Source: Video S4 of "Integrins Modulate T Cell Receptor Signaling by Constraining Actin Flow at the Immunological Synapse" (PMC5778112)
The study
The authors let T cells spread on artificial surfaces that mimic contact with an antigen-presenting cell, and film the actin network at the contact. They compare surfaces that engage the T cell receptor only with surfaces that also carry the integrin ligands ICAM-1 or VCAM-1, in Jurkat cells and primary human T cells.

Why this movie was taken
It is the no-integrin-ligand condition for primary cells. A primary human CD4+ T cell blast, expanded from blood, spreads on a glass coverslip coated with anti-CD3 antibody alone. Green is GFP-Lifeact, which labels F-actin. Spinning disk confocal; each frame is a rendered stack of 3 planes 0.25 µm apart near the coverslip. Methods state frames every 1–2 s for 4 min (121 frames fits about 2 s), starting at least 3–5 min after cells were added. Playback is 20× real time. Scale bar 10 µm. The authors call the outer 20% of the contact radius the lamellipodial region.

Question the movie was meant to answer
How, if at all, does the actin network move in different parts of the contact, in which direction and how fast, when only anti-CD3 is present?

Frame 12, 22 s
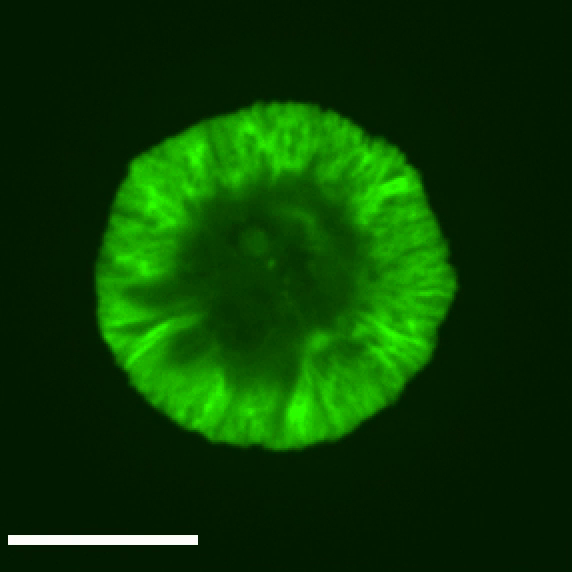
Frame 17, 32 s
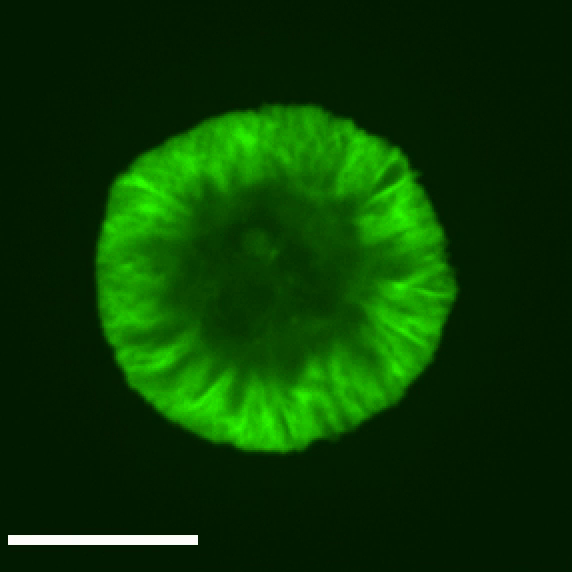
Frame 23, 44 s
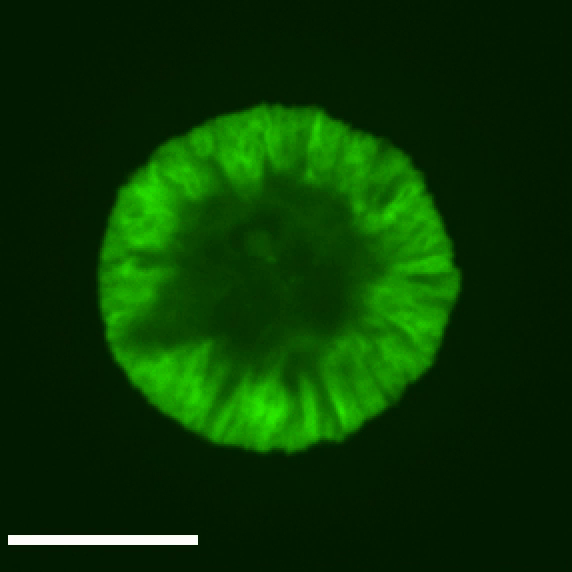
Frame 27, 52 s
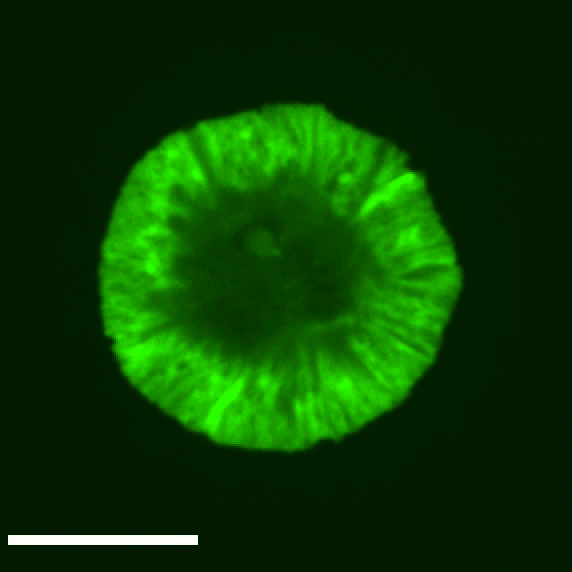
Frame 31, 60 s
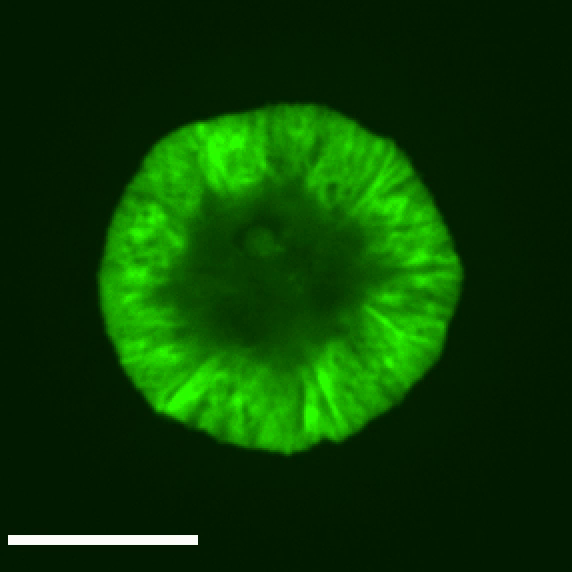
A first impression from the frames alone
One sector repeatedly opens deep clefts beside a dense radial bundle. Cleft-and-bundle pairs are seen in nearly the same sector at 20-26, 40-48, 80-90, 116, 164-170, 182-184, 210-212 and 226-240 s. The actin there turns over many times between these events at the measured flow speed, so the site outlasts its filaments. The earlier count of about 13 of 30 deep clefts in one 40-degree sector agrees. A membrane fold, a stable edge-assembly defect, an attachment defect or uneven anti-CD3 could each hold the site (inference). Whether the recurrence has a preferred interval is open.

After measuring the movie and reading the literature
Actin gaps recur at two fixed sites
In one spread T cell, 13 of 29 deep gaps in the inward-flowing actin ring opened within one ninth of its circumference, at two neighbouring spots beside a bright ridge, for four minutes although the actin there is replaced in roughly 13 seconds.

What could not be shown comes first. The test that decides between a property of the cell and uneven anti-CD3 needs a labelled coating or a clear cell movement over the glass; neither is available. The test for a membrane fold needs a membrane or height signal. And two tests went against my own first reading: the bright ridge does not generally swing sideways to open a gap (flanks diverged in 6 of 22 events), and the two gap sites do not reliably alternate (11 of 22 events; both deep in 13 of 22), despite a negative whole-trace correlation. I withdraw that mechanism.

What remains is a fixed place. The actin ring flows inward at about 0.27 um/s if frames are 2 s apart, so it is replaced in roughly 13 s (transit time inferred). Yet after unwrapping each frame around the cell's own outline and normalising each ring, 13 of 29 deep clefts fall in one 40-degree window, as do 10 of the 13 deepest; 0 of 2,000 angular shuffles matched. The lower-left bin holds a deep cleft in 72% of frames, others in 7-26%. There are two sites 17 degrees apart with a bright ridge between them in the time average. Shallow clefts do not cluster (p = 0.16), and the rest of the ring has a weaker fixed pattern too.

The clefts do not cross the whole ring. Averaged over 10 and 12 events, the rim keeps normal actin before and during each cleft, and the loss begins near 0.88 of the radius and deepens inward. Gaps of 50% planted at the rim, down to 3 degrees wide, were plainly detected there. A strong stable defect in edge assembly is therefore unlikely, although inward-travelling lags at one site leave a weak one possible.

The best remaining account is a local irregularity behind the edge, such as a fold or weakly attached strip, at about 0.42; uneven anti-CD3 is close at 0.33. The site follows the cell slightly better than the image, but the whole cell may simply have drifted with the stage. Neighbouring actin does not make up all the lost signal, so lift out of focus is also open.

None of five other movies clearly shows the paired gaps, and none is a second primary cell on anti-CD3 alone. The source paper does not resolve actin by angle. The nearest paper opened describes folds set back from the edge in disk-shaped fibroblasts. New here is only the recurrence at fixed sites in one T cell.

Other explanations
(1) Uneven anti-CD3 or coating flaw under the site, 0.33. Predicts a fixed site, as seen. The cell-frame preference is small, and outline, vesicle and centroid shift together by about 20 px, so stage drift would move glass and cell alike. Cannot be tested without an anti-CD3 channel.
(2) Stable edge-assembly defect, 0.07. Against: rim bands normal in the averages of 10 + 12 events and the planted-gap control. For: at site 206 the density signal lags inward by 2, 2, 6, 10 s, near flow speed; a much weaker or narrower rim defect is not excluded.
(3) Brief z-lift without any fold or adhesion cause, or shading by an overlying organelle, 0.10. Three rendered planes cannot separate loss from lift; mean density over +-20 deg is 0.89-0.93 at the sites against 0.94 at other clefts, so neighbours do not make up all the lost signal. Filling within seconds argues against a fixed obstacle.
(4) Memoryless drifting microspikes, 0.05: against, 0 of 2,000 shuffles.
(5) Focus or display artefact, 0.03: whole-ring dimming is normalised out and gaps are local.

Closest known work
Nearest opened: PMC7296148, disk-shaped fibroblasts on fibronectin. Bundles drift sideways and fuse under retrograde flow; 'actin folds' set back from the edge are attributed to centripetal contraction of a curved sheet. Same: disk geometry and structure starting behind a normal edge. Left as new: deep gaps recurring at fixed angles in a T cell over many actin transits.
PMC8553091 (opened): simulated lamellipodium; flow, adhesion and crosslinking make bundles, with bending near adhesions; no recurring gaps in passages read.
PMC4956410 (opened): Lifeact primary T cells on anti-CD3, retrograde flow, ruffling, edge WAVE2; same preparation, no fixed site in passages read.
PMC6898998 (opened): primary versus Jurkat actin; no recurring gaps in passages read.
PMC7049817 and PMC5835143: abstracts only.

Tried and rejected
Ridge swinging sideways to open gaps: 6 of 22 events, p = 0.64 and 0.48. Alternating sites: 11 of 22 events; both sites deep in 13 of 22. Preferred interval: unproven. Slower flow in the sector: no. Outline corner: no. Divergence of mean tangential flow as the cause of low density: correlation has the wrong sign (r = +0.35). Cell versus glass frame: cannot be separated. Clustering of shallow clefts: no (p = 0.16).

